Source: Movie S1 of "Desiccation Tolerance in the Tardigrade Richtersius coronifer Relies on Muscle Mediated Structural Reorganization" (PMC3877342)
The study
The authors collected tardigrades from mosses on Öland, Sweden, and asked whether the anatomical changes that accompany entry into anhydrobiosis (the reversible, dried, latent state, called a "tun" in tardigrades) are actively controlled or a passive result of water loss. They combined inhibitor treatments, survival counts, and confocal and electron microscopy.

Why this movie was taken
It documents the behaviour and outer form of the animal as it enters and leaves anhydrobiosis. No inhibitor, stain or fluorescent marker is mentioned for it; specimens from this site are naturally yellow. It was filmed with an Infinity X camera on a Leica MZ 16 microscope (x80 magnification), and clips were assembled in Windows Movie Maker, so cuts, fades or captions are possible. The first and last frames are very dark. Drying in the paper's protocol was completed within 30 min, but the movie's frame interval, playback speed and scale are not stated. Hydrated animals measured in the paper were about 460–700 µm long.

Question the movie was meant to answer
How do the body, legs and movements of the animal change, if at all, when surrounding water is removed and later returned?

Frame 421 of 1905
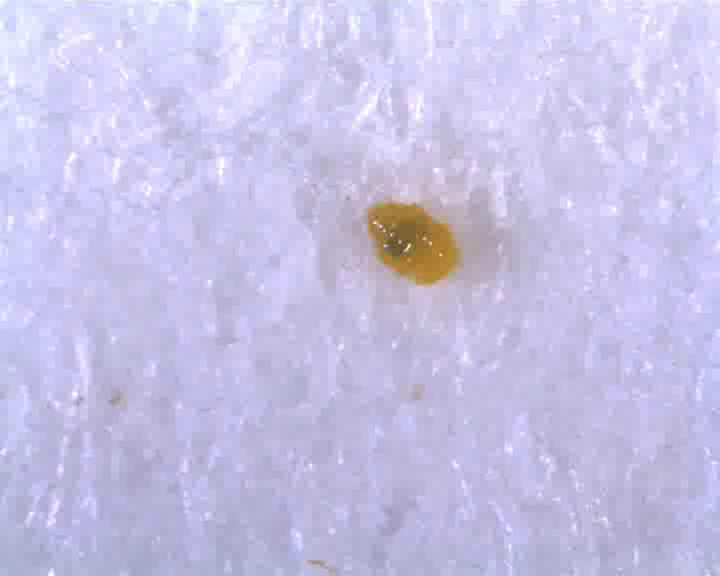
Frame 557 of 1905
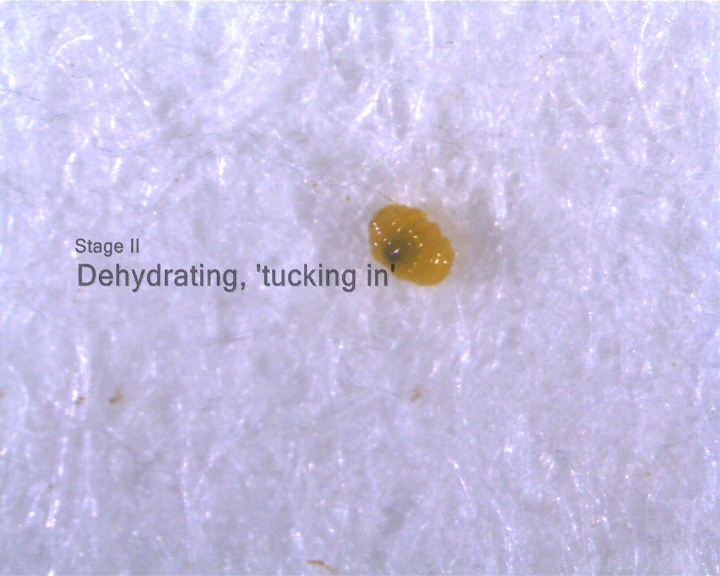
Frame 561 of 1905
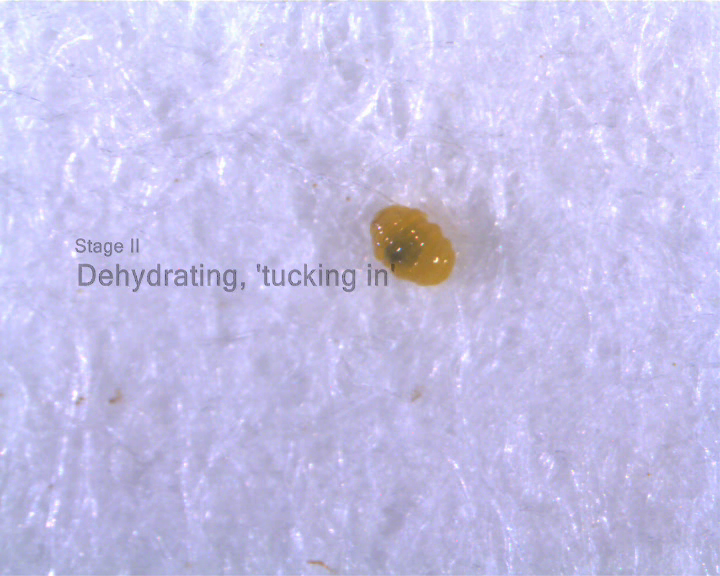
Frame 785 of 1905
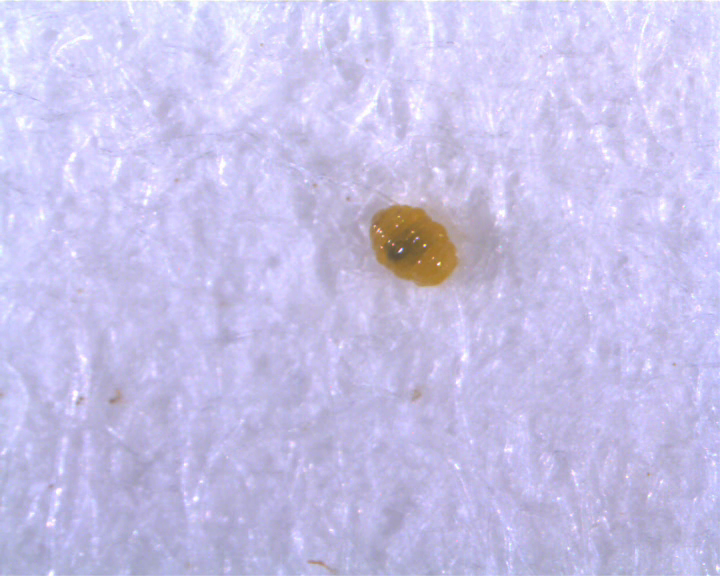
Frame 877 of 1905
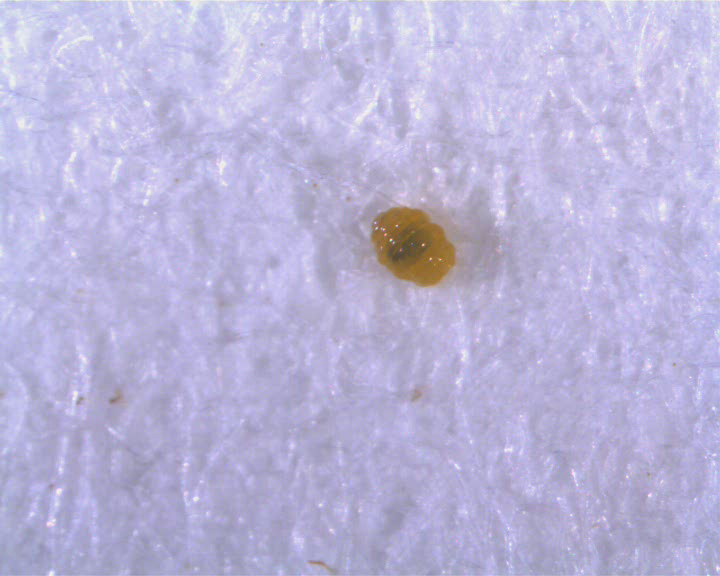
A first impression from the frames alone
The tun is formed through repeated partial re-extensions with a declining reach. Seen: after it has already closed up, the animal lengthens (around 473), shortens (524-561), lengthens again with one end squared off (677), then shortens. The gut mass slides and turns each time while the surrounding fibres stay put, and later reaches are no longer than about nine tenths of the first. Established: tardigrades shorten with longitudinal muscles and re-extend by fluid pressure. Inference: the tun is not reached in one contraction. The animal may ratchet into shape, with each re-extension limited by less cavity fluid, or it may make escape or grip attempts that fail as the fluid skeleton drains. The declining reach could act as a readout of remaining fluid. The background does not predict cycling, and passive collapse would not reverse.

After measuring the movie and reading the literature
Drying water bear stretches and squeezes repeatedly
In one film of one drying water bear, the nearly closed body shortened and partly stretched out again about three times, mostly at its two ends, which is the "tucking in" movement the authors had already described; the idea that the shrinking stretches measure lost body fluid was not supported.

What cannot be settled comes first: there is one animal, one clip, one viewing angle, no filmed inhibitor treatment and no stated playback speed. Cause and mechanism are untested in these pixels.

A water bear entering the dried state must fold a long, fluid-filled body into a compact tun. The reader noticed that closure here is not one smooth contraction, and that is right. With the background fixed to within 0.15 px, length varies between about 116 and 88 px while width stays at 68 +/- 1 px. Three interior minima are each followed by re-extension, at all four colour thresholds. The same measure reads the obvious lengthening on rehydration.

The movement is less 'whole trunk' than the reader thought. Notches in the outline stay nearly in place in the mid-trunk while the ends draw in and push out; over seven swings the end regions, about half the body, supply roughly 55-95% of the change, two swings being near an even share. Between frames 601 and 633 one end region shortens by 27% and the other not at all. That argues against rigid tilting, although ends bending downward would look the same from above. Creases open and close, and the gut moves about 21 px, but not in step with length. Active muscular tucking is the best explanation, about 80%, by inference.

The stronger claim, that falling reach measures remaining cavity fluid, is not supported. All three later maxima are below the first (0.89, 0.91, 0.84), but one of three successive steps rises, the trend is borderline (p=0.057), and area at fixed length does not change detectably. The minima fall in two of two steps and then stay flat; falling minima occur in 23% of random drifting series with four peaks, and the full pattern in 5.9%. An abrupt step at frames 489-493 and a compression refresh at 645 make timing unsafe.

The paper already covers the core. It names this stage 'tucking in', says organs 'seem to be tucked in place by undulatory movements of the trunk', cites this movie, and credits the muscles. Animals treated with phalloidin or DNP collapse flat. All four figures were opened; they and Table 1 show end states, not length over time. Other papers opened at passages report contraction or end states.

What remains new is small: numbers for one animal, showing three partial re-extensions mostly at the ends. Timed side and top views of many animals, with mass measured, would test whether closure really steps down.

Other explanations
1. Declining reach limited by draining cavity fluid: about 8% as the main cause. For: 3 of 3 later maxima are below the first. Against: only 2 of 3 steps fall, p=0.057, area at fixed length unchanged, minima also lower. Thickness unseen, so not excluded.
2. Failed escape or gripping attempts: about 20% as a part of the same muscle activity, not exclusive of it. For: corner at f653-685 may be a head or leg end. Against: no net displacement, no reaching leg identified.
3. Rolling or rigid tilting only: about 4%. Earlier I argued from one end staying fixed, but a tilt hinged at that end would also do this; the proper test is local length. It came out non-uniform (f601-633: -27% at one end, about +2% at the other), against rigid tilt. Some rocking remains likely.
4. Bending or curling of the ends out of the view plane rather than telescoping: about 30% as a contributor; still active movement. A top view cannot separate them.
5. Segmentation, drift, caption or edit artefact: about 2% for the cycling itself. f489-493 is an abrupt step (background step 1.15 versus median 0.83), which may be a fast contraction or dropped frames, and f645 is a compression refresh; timing is unsafe.
6. Passive drying or capillary pulling: about 3%; it does not readily reverse three times.

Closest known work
Nearest: PMC3877342 (source; opened, all four figures). Same movie and movements, described as undulatory trunk movements that tuck organs in, attributed to muscle. Left as new: only the numbers, namely three partial re-extensions in one animal, concentrated at the ends.
PMC5102368 (opened at passages): same species; tun, semi-tun and non-tun end states, with more failed contraction at the 5th-6th drying. Its cycles are whole desiccations.
PMC10620314 (opened at passages): contraction into osmotic and DNP tuns in Echiniscoides, as end states.
PMC10793892 (opened at passages): chemically induced tuns need cysteine oxidation; no movement traces in the passages read.
PMC7062702 (opened at passages): Hypsibius hydrated and tun lengths (164 and 101 um); no time course in the passages read.
Searches gave nothing nearer in open titles and abstracts; older or closed tardigrade work was not reachable.

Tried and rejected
- Caption, threshold, drift and illumination as causes of the cycles: rejected.
- Rigid tilt: tested by outline notches, change is non-uniform. My earlier 'one end fixed' argument was insufficient and is withdrawn.
- Whole-trunk shortening: narrowed, since most change is at the ends.
- Ratchet: falling minima arise in 23% and the full pattern in 5.9% of red-noise series with four peaks; probability lowered from 0.30 to 0.15.
- Clean decline in reach: borderline, p=0.057, with a reversal at the third maximum.
- Water loss from area at fixed length: none detected, interval about +/-5% over the clip.
- Gut and length moving in step: not supported, r=0.18.
- Stage III as motionless control: zero background difference, possibly a held still; it bounds segmentation noise (length SD 0.8 px) only.
- Stage IV as positive control: the length measure shows the visible lengthening, 135 to over 220 px.
- Comparing pixel sizes between stages: rejected, scene differs and scale is unstated.

